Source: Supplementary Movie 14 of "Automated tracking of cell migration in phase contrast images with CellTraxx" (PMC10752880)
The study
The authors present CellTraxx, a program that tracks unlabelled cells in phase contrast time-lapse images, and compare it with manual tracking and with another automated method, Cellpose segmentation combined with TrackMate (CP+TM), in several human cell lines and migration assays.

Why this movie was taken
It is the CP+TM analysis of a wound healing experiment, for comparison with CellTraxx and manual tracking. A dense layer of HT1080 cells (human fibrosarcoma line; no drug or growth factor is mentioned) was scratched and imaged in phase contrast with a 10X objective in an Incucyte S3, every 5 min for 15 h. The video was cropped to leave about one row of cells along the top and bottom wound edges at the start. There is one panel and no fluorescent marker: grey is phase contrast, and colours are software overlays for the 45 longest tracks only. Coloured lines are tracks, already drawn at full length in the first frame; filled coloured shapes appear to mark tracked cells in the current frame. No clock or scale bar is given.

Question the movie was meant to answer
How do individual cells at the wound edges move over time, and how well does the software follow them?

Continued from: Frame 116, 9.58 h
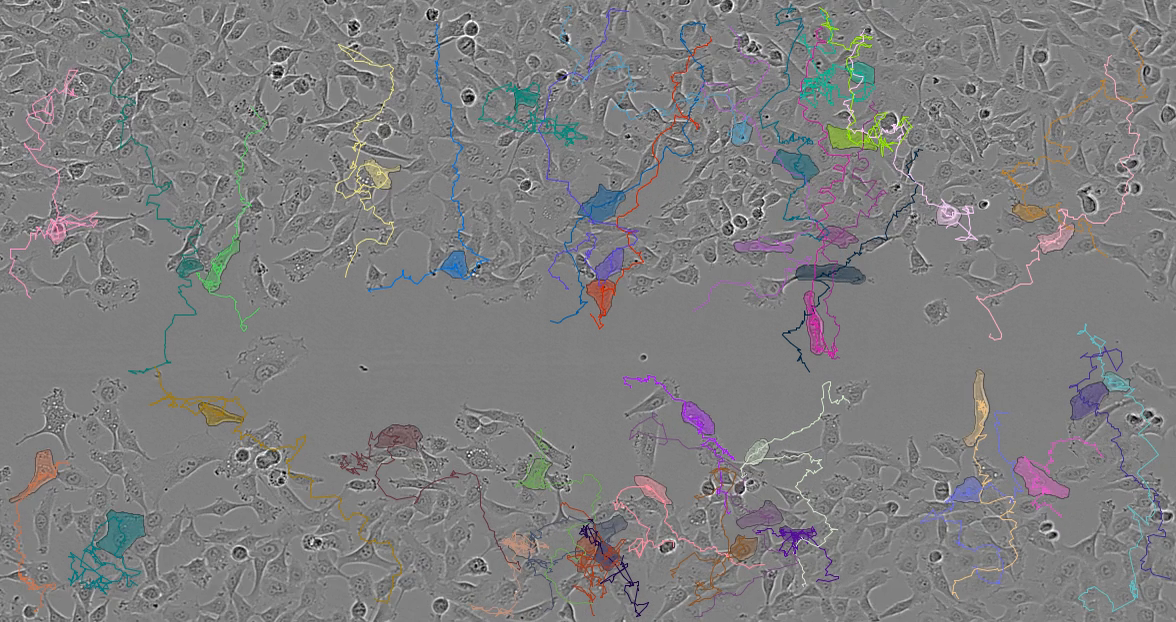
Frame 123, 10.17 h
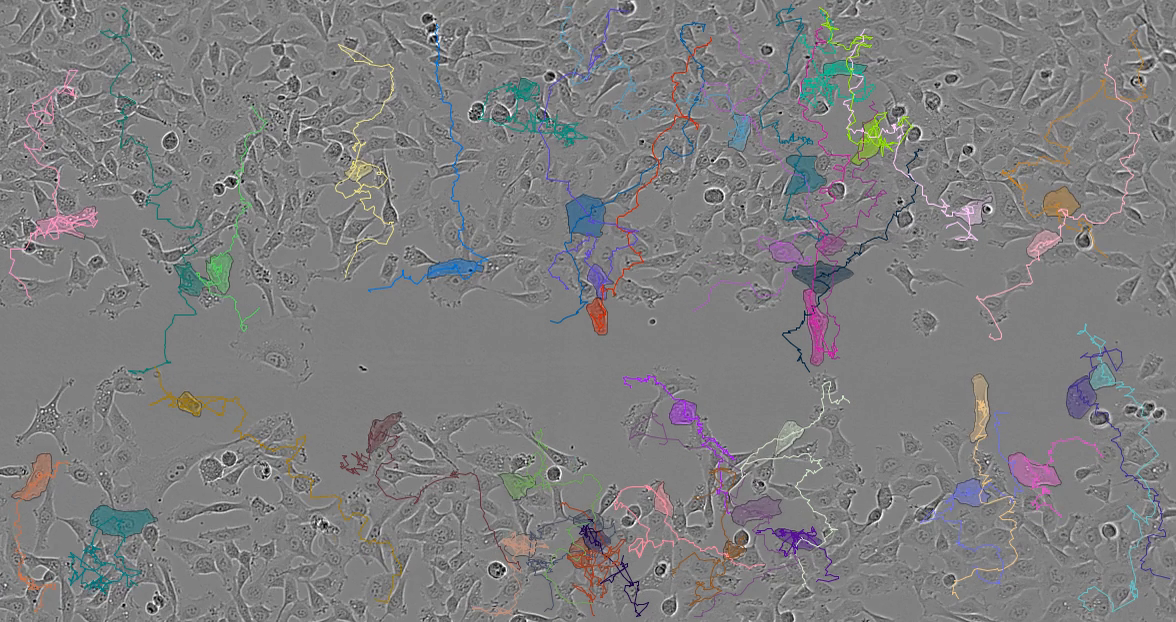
Most HT1080 cells at the front are now choosing between competing protrusions, so their axes turn faster than their bodies advance. The lower-right spindle pushes out a side protrusion that is clear from 9.75 to 10.00 h, then withdraws it and is a straight spindle again by 10.08 h, with almost no net gain. Probably its established front kept the stronger Rac activity and adhesions. Opposite it, the triangular cell that lay along the margin shortens and regains a corner toward the gap by 10.17 h, so its turn sideways at 9.58 h was temporary. The spindle beside it stays stretched.

The fan-shaped cell still holds its direction. Since 6.17 h it has crossed ground about three times as fast as the lower margin behind it, and its lamella now lies close to the upper-margin cells.

Elsewhere, an upper-margin leader elongates along the edge by 9.83 h, while the lower-left leader travels mostly sideways. The pale-tracked cell advances obliquely, about one cell width.

Behind the upper-right front, a cell becomes round and bright by 10.00 h and stays so, probably entering mitosis.

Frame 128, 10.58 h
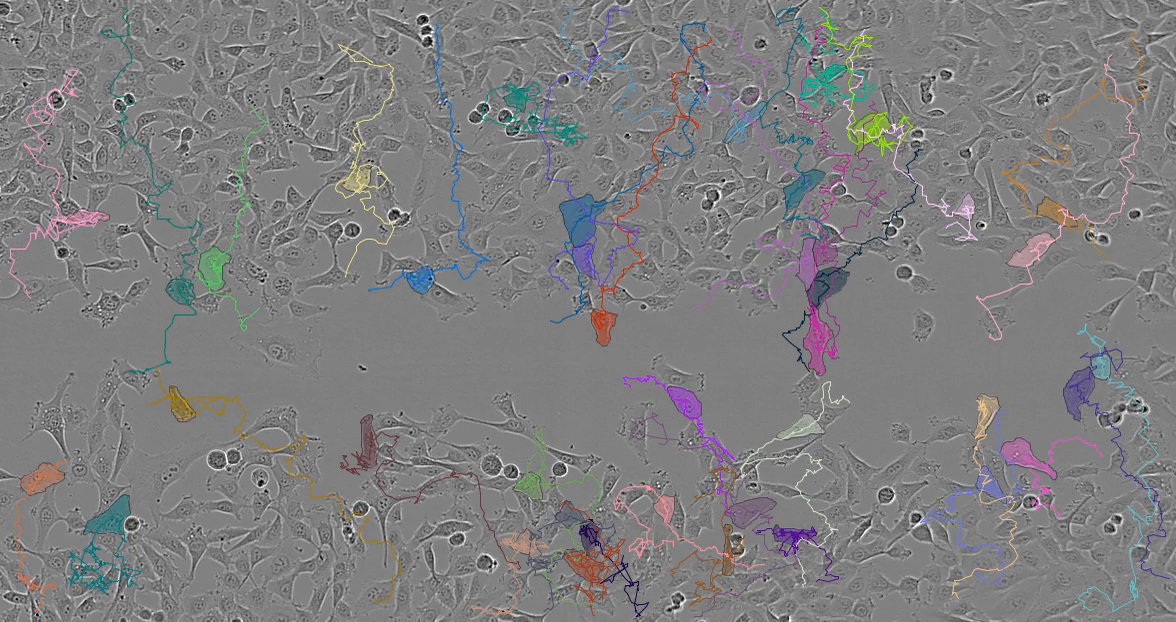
The HT1080 fronts are starting to meet across the gap, at two places. At the upper-right front, the stretched spindle extends its tip until it appears to touch the projecting lower-margin cell by about 10.50 h. At the left, the fan-shaped cell that left the lower margin brings its thin lamella up against upper-margin cells, and its body slows. Nobody has visibly withdrawn, as in HT1080 collision assays, where partners did not repel one another (PMC6589087). At this resolution, close approach without true contact is also possible.

The lower-right tracked cell loses its long front: it is compact by 10.33 h, fans out again by 10.42 h and re-elongates, ending with its tip behind where it began. Its earlier front was therefore not stably anchored, and a new protrusion had to be built. An upper-margin leader also shortens, but moves along the edge.

The cell rounded since 10.00 h divides between 10.25 and 10.33 h, confirming mitosis, and a nearby rounded cell is a pair by 10.42 h. An untracked front cell rounds up by 10.50 h, probably entering mitosis.

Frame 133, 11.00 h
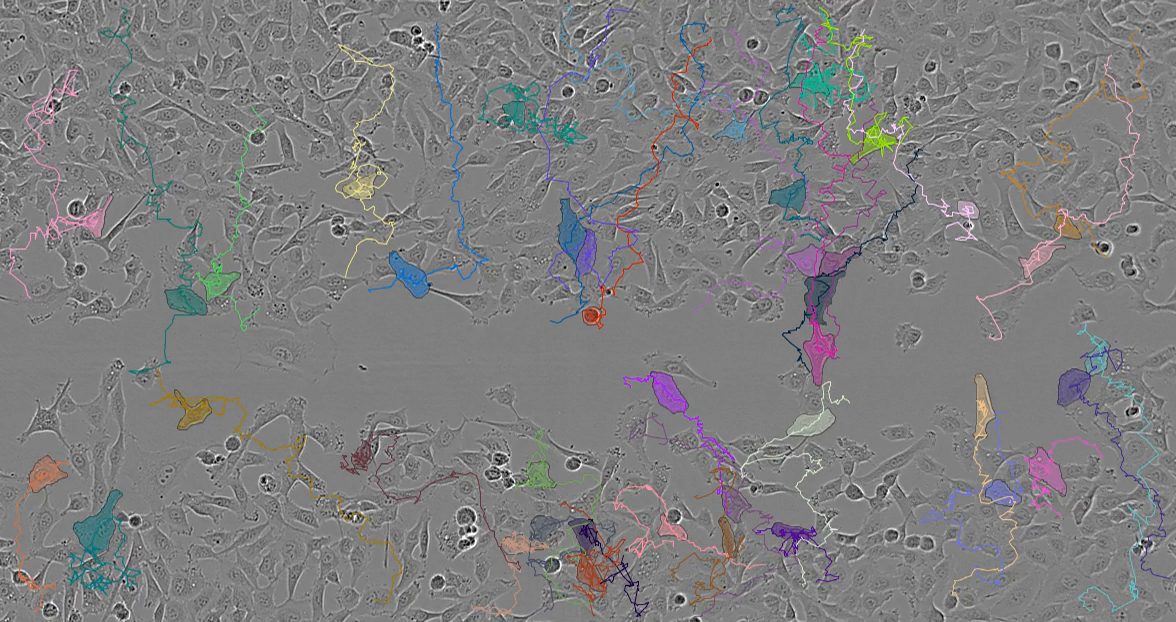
The HT1080 front is losing one of its leaders to probable mitotic entry while neighbours push on. The foremost tracked upper-middle cell narrows at 10.67 h, is round and bright by 10.75 h and stays so, which stalls it at the edge. At the lower right, a round cell becomes a touching pair by 10.67 h, and its daughters are flattening by about 11.00 h. A second cell further back draws up into a teardrop at 10.67 h, is a pair by 10.92 h and is still bright at 11.00 h.

Meeting has not driven the opposing cells apart. The upper-right spindle stays beside the lower-margin cell, with neither clearly retreating, and the fan-shaped cell stays against the upper margin. A repulsive response is therefore absent or slow, or the cells never truly touched. Behind the spindle, its tracked follower turns and tapers inward, making a short file, perhaps guided by contact.

The lower-right tracked front cell stretches into a spindle by 10.92 to 11.00 h, its tip advancing while its rear stays put: protrusion again precedes rear release. The slender lower-margin cell in the middle lengthens and shifts obliquely inward.

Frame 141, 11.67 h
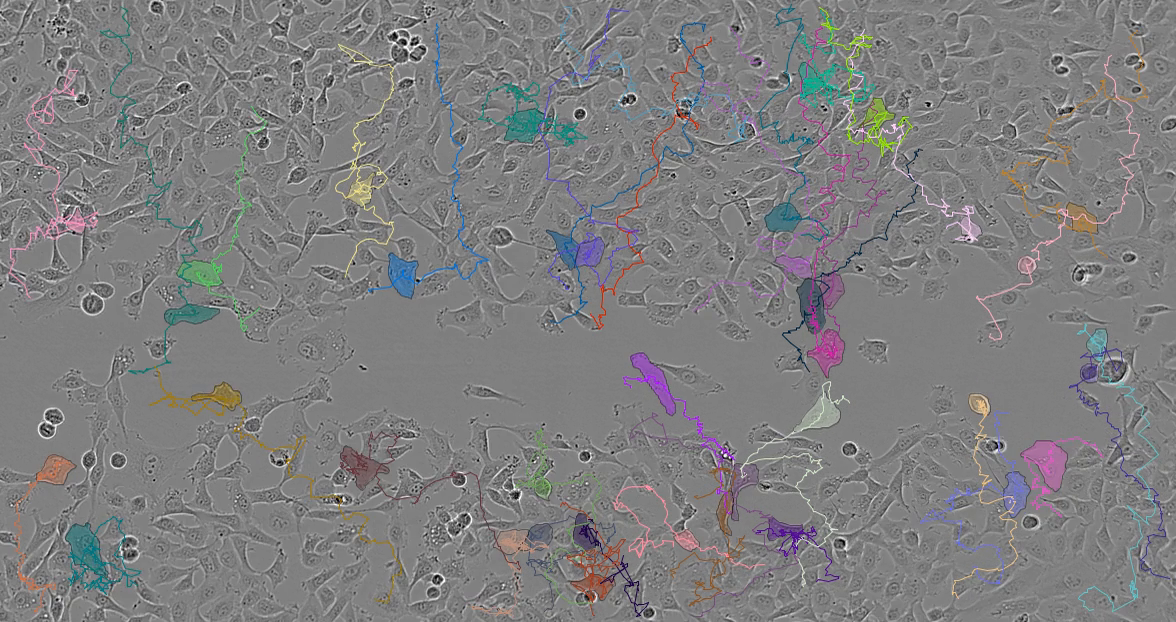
Several HT1080 front cells interrupt invasion by rounding up and dividing. The rounded upper-middle leader stays round until 11.17 h and is a touching pair by 11.33 h, confirming mitosis. The software drops its label at that step, and the daughters are spreading by 11.67 h. At the lower-right front, the stretched spindle shortens from 11.25 h and is small and round by 11.67 h, so its protrusion never became a full crawling cycle and its tip gives back ground. A tracked upper-right cell, elongated at 11.00 h, is round by 11.42 h and stays so. Both are probably entering mitosis. A cell at the far lower-left edge is round by about 11.33 h and a touching pair by 11.67 h.

At the narrow meeting point, the upper spindle withdraws its long tip and broadens by 11.33 h, while the lower tracked cell turns and points toward it. That one-sided retraction could be contact inhibition or ordinary rear-and-front remodelling; mutual repulsion is not evident. At the left, the fan-shaped cell stays joined to the upper margin and has stopped advancing. The slender lower-margin cell re-elongates by 11.58 h and its tip gains ground.

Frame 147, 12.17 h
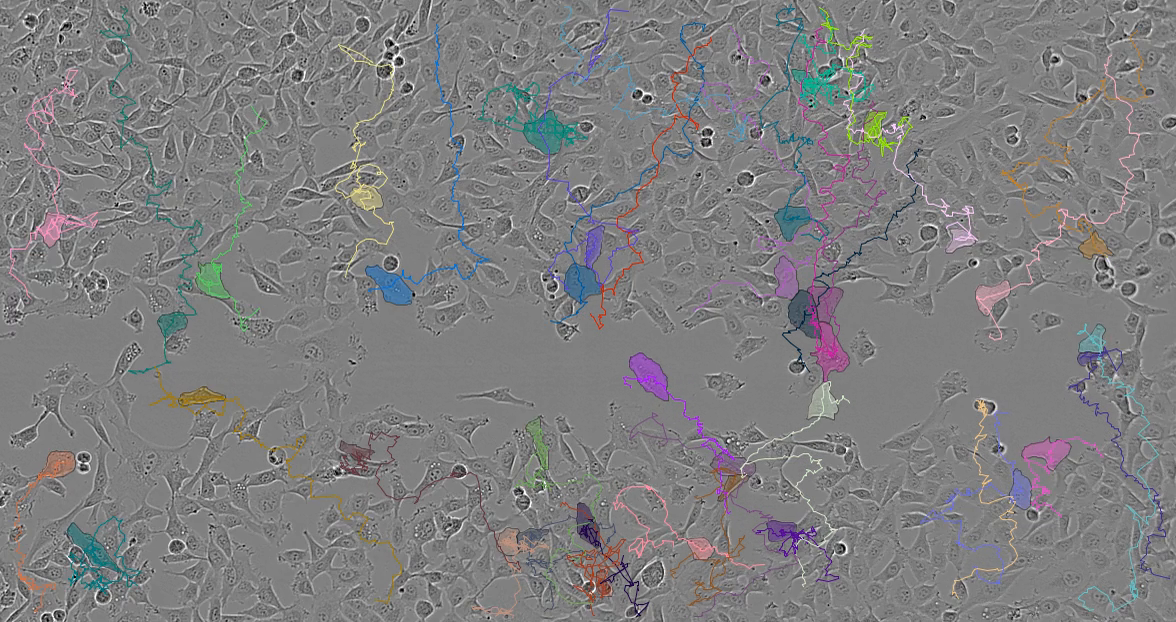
The HT1080 fronts are now joined at several places, so the gap survives as narrow openings, and the divisions begun earlier are finishing. At the right edge, a cell reaching down from the upper margin meets one stretching up from below by 12.00 h, and they hold as a chain. At the left, lower-margin cells catch up with the fan-shaped cell by 12.17 h, which then links both margins. At the older meeting point, the upper tip again reaches the lower tracked cell, without recoil, weakening the case for repulsion.

The round tracked cell at the lower-right front keeps its shape through 12.00 h and is a touching pair by 12.08 h, confirming mitosis. At the far lower-left edge, the earlier pair flattens, so its daughters are re-adhering. The rounded upper-right cell becomes a pair at 11.75 h, but its track jumps to a spread cell just beneath. The inward run that follows is therefore probably a neighbour's crawling cycle: a tracking error rather than the mother's persistence.

A front cell beside the meeting point rounds by 12.08 h, probably entering mitosis. The slender lower-margin cell shortens mainly from its rear, gaining little ground.

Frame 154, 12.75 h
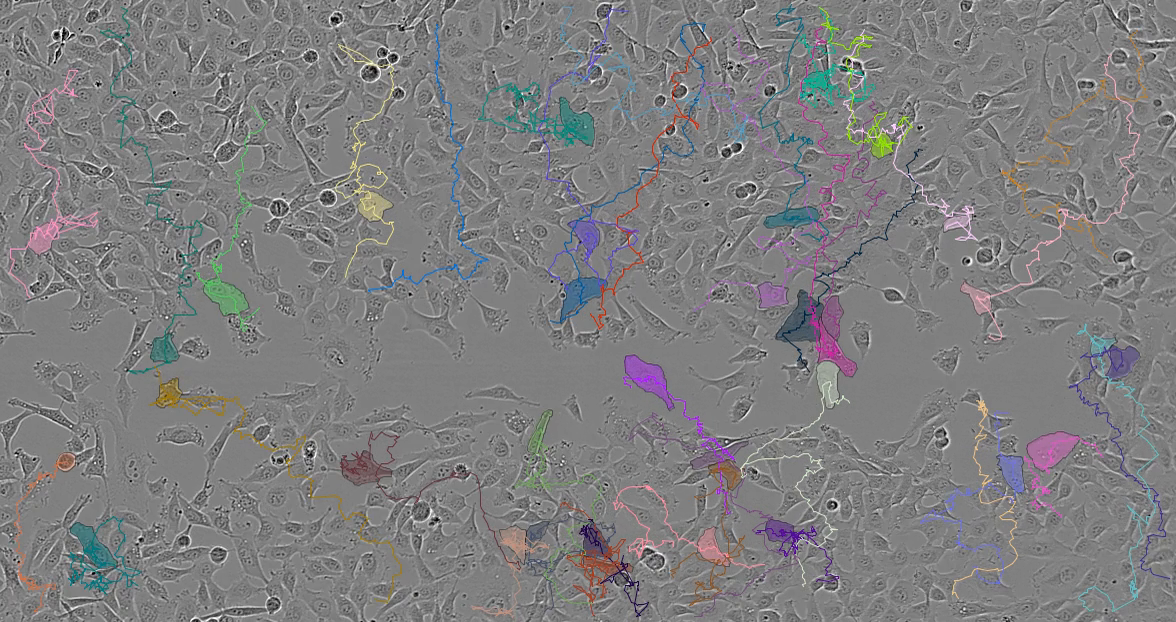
The HT1080 cells are shedding another single cell into the gap while front cells divide and quickly re-adhere. At the lower-right front, an untracked projecting cell draws in its trailing process by 12.50 h but stays joined by a thin strand to a newly spread daughter cell. The strand is gone by 12.67 h, and the cell then lies compact and alone slightly further inward. Probably actomyosin tension broke a weak contact or a rear adhesion.

That daughter's pair, still round at 12.17 h, begins flattening by 12.25 h and is elongated by 12.50 h. The front cell rounded at 12.08 h is a pair by 12.58 h, confirming mitosis. Another lower-margin cell rounds by 12.33 h and is a pair by 12.67 h. The far-left tracked lower cell is now round too, probably entering mitosis.

Travel remains small: the lower-left leader shifts sideways, the slender cell hardly advances, and the cells at the meeting point stay close without recoil.

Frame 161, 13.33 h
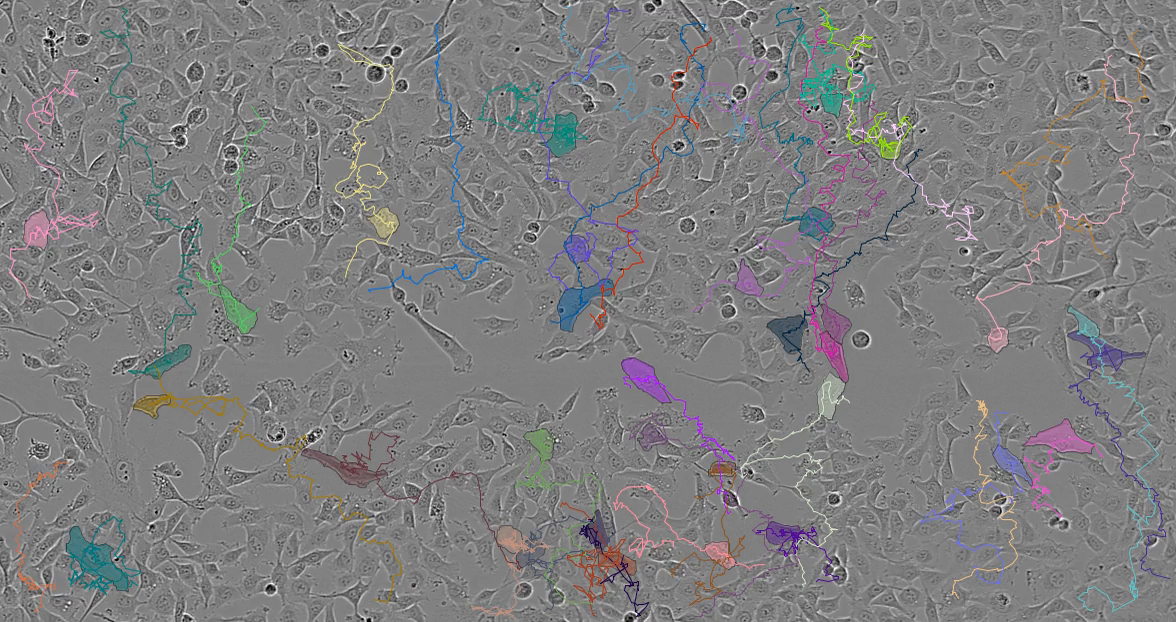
The HT1080 cells are finishing one round of divisions while the joined fronts cut the gap into shrinking pockets. Behind the upper-right edge, a rounded cell becomes a touching pair by about 13.08 h and its daughters are flattening by 13.25 h, again showing rapid re-adhesion. The paired cells at the lower-right margin also re-spread. The far-left tracked cell, round since 12.67 h, furrows at 13.00 h and is a pair by 13.08 h; the software loses it at that step, and the daughters are flattening by 13.25 h. By contrast, the spread untracked cell beside the meeting point narrows to an oval by 13.00 h and is round and bright by 13.17 h, probably entering mitosis.

Crawling continues alongside. A tracked upper-right front cell draws in its rear and moves inward steadily, slowing after 13.17 h, when it is compact, as expected when rear contraction completes a cycle.

Elsewhere, cells mostly reshape: the fan-shaped cell stays in place, spanning both margins, the lower-left leader shifts sideways, and the slender cell barely advances. At the meeting point the opposing cells remain close without recoil.

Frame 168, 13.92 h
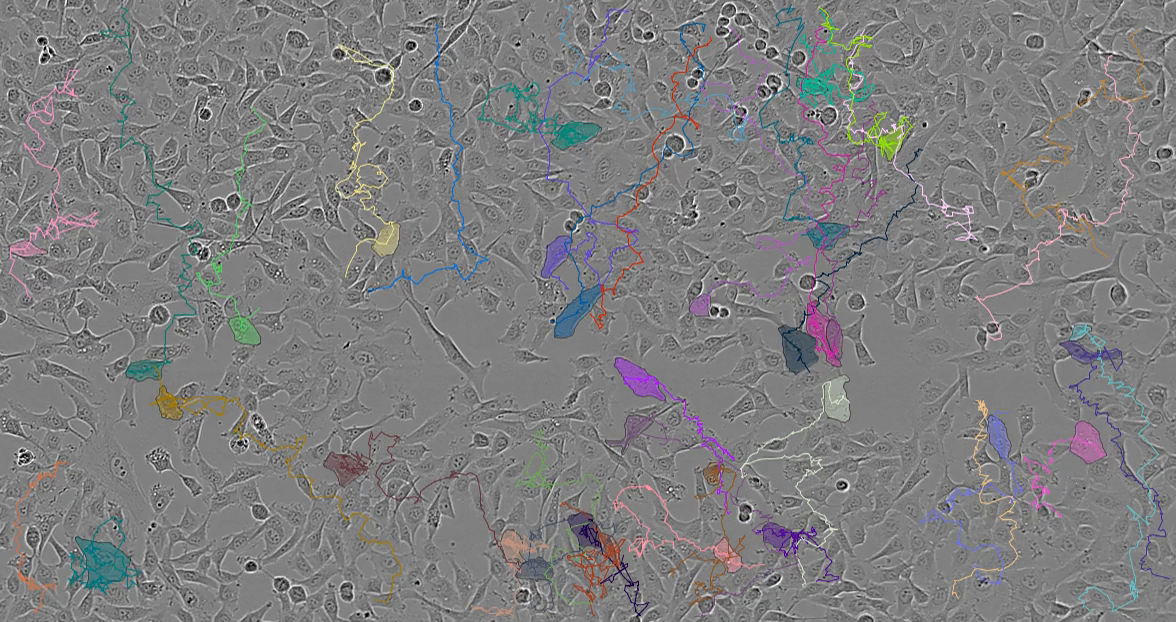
The HT1080 cells are closing the remaining pockets while dividing and re-attaching at the upper-right front. The untracked round cell beside the meeting point is a touching pair by 13.42 h, confirming mitosis. By 13.67 h spread cells have replaced the pair, a fast return to adhesion. A cell just behind rounds by 13.67 h and another by 13.92 h, both probably entering mitosis. The tracked upper-right cell, compact since 13.17 h, rounds up and is a touching pair by 13.83 h, when its label disappears. Its earlier compaction was therefore probably premitotic rounding rather than the end of a crawling cycle.

To the right of the meeting point, a single cell that had been crawling alone in the gap stretches until its tip reaches a spread upper cell by about 13.50 h while its rear joins lower-margin cells, adding another bridge. At the meeting point itself, the upper spindle's tip pulls back slightly by 13.92 h while the opposing cell broadens in place. This could be weak contact inhibition or ordinary retraction.

Elsewhere, an upper-left leader draws in its rear as its body moves inward, and a lower-right cell shortens, then re-elongates toward the gap. The slender cell hardly advances.

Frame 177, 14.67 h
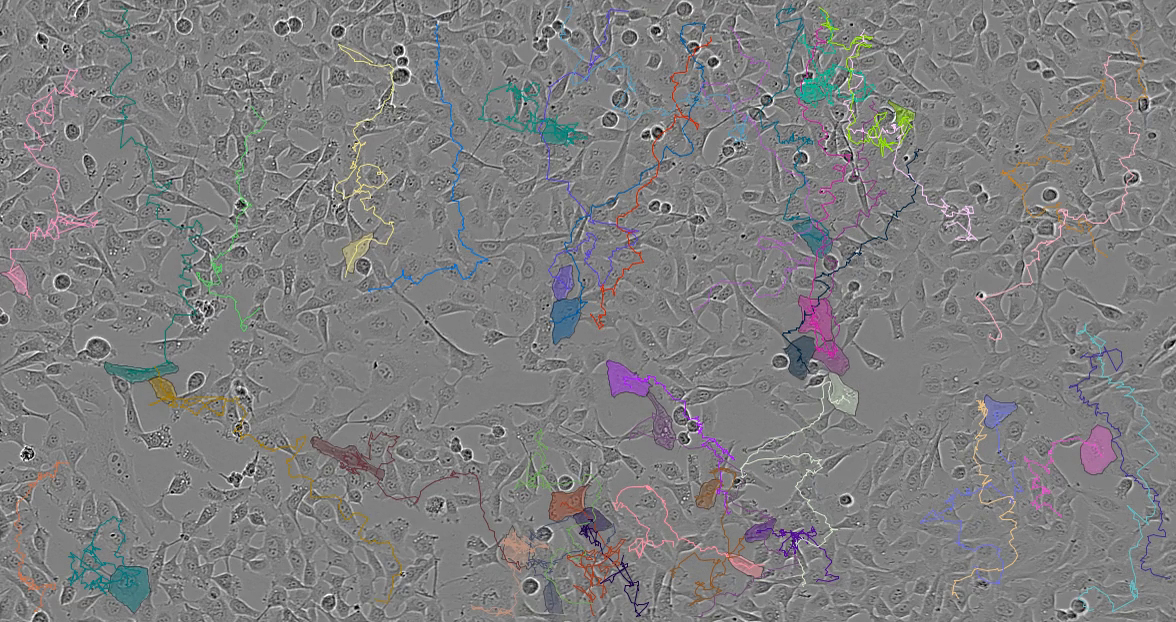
The HT1080 fronts have merged along most of the wound, and only a few pockets of bare substrate remain between them. At the left, the lower leader stretches into a spindle whose tip appears to touch the upper-margin leader by about 14.33 h, then draws in its rear, while the upper leader has lengthened along the margin. At the older meeting point, a cell wedged between the opposing cells rounds by 14.42 h and is a pair by 14.58 to 14.67 h, so division now takes place within the seam itself. The broad upper cell beside it narrows by 14.67 h, and with dividing neighbours that retraction is hard to assign to contact inhibition.

Behind the slender cell, two adjacent cells are round by 14.42 h, and three or more smaller round bodies replace them by 14.67 h, so at least one has probably divided. A tracked neighbour extends a long process to the slender cell's rear and realigns behind it, perhaps by contact guidance. The slender cell broadens its front but gains little ground. An upper-middle follower moves inward, closing on its stalled leader.

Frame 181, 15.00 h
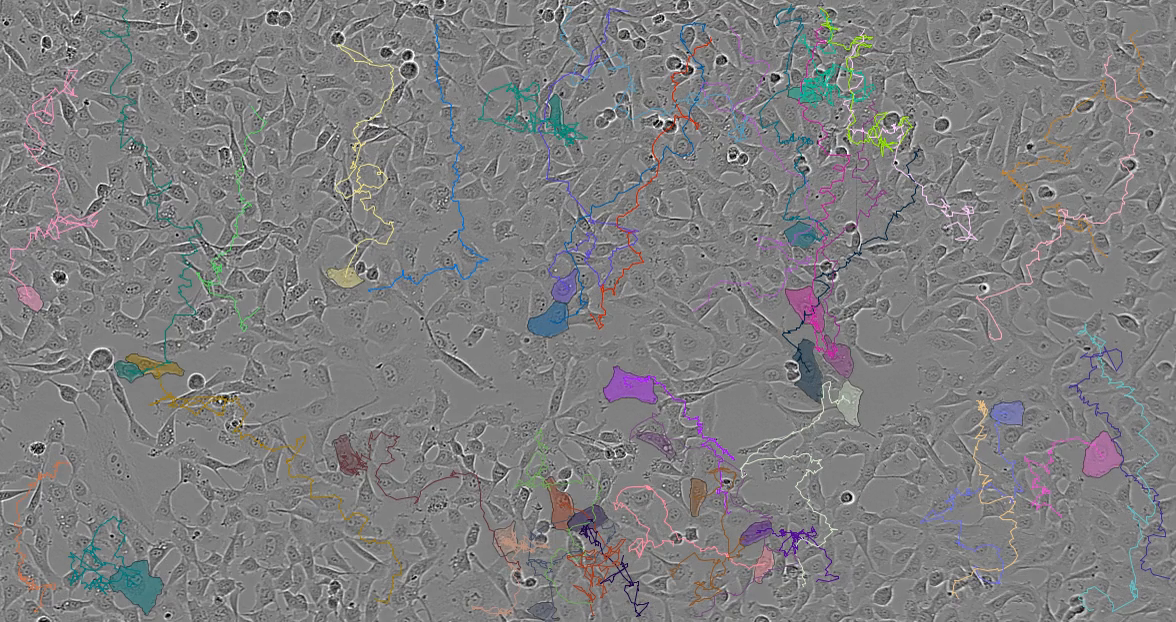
The HT1080 cells end the 15 h with the wound almost closed: the fronts are interleaved along most of its length and only a few small pockets of bare substrate remain, while divisions finish around still-crawling cells. At the older meeting point, the rounded neighbour is a touching pair by 14.83 h, confirming mitosis. The broad upper cell beside it re-extends into a long shape reaching the opposing cell, so its earlier narrowing was not lasting repulsion. At the left, the lower leader pushes up against the long upper leader, and contact is now convincing. Between 14.75 and 14.92 h, however, the two labels redivide the same pair of cells, so their identities may have been swapped.

Behind the slender cell, the small round bodies flatten by about 14.92 h, consistent with daughters re-adhering. The tracked neighbour loses its process by 14.83 h and becomes compact, weakening the contact-guidance reading. The slender cell broadens at its rear and barely travels, while the upper-middle leader shifts obliquely with its follower close behind. Closure was therefore reached through many interrupted individual journeys, with competing protrusions and mitotic pauses probably limiting persistence.

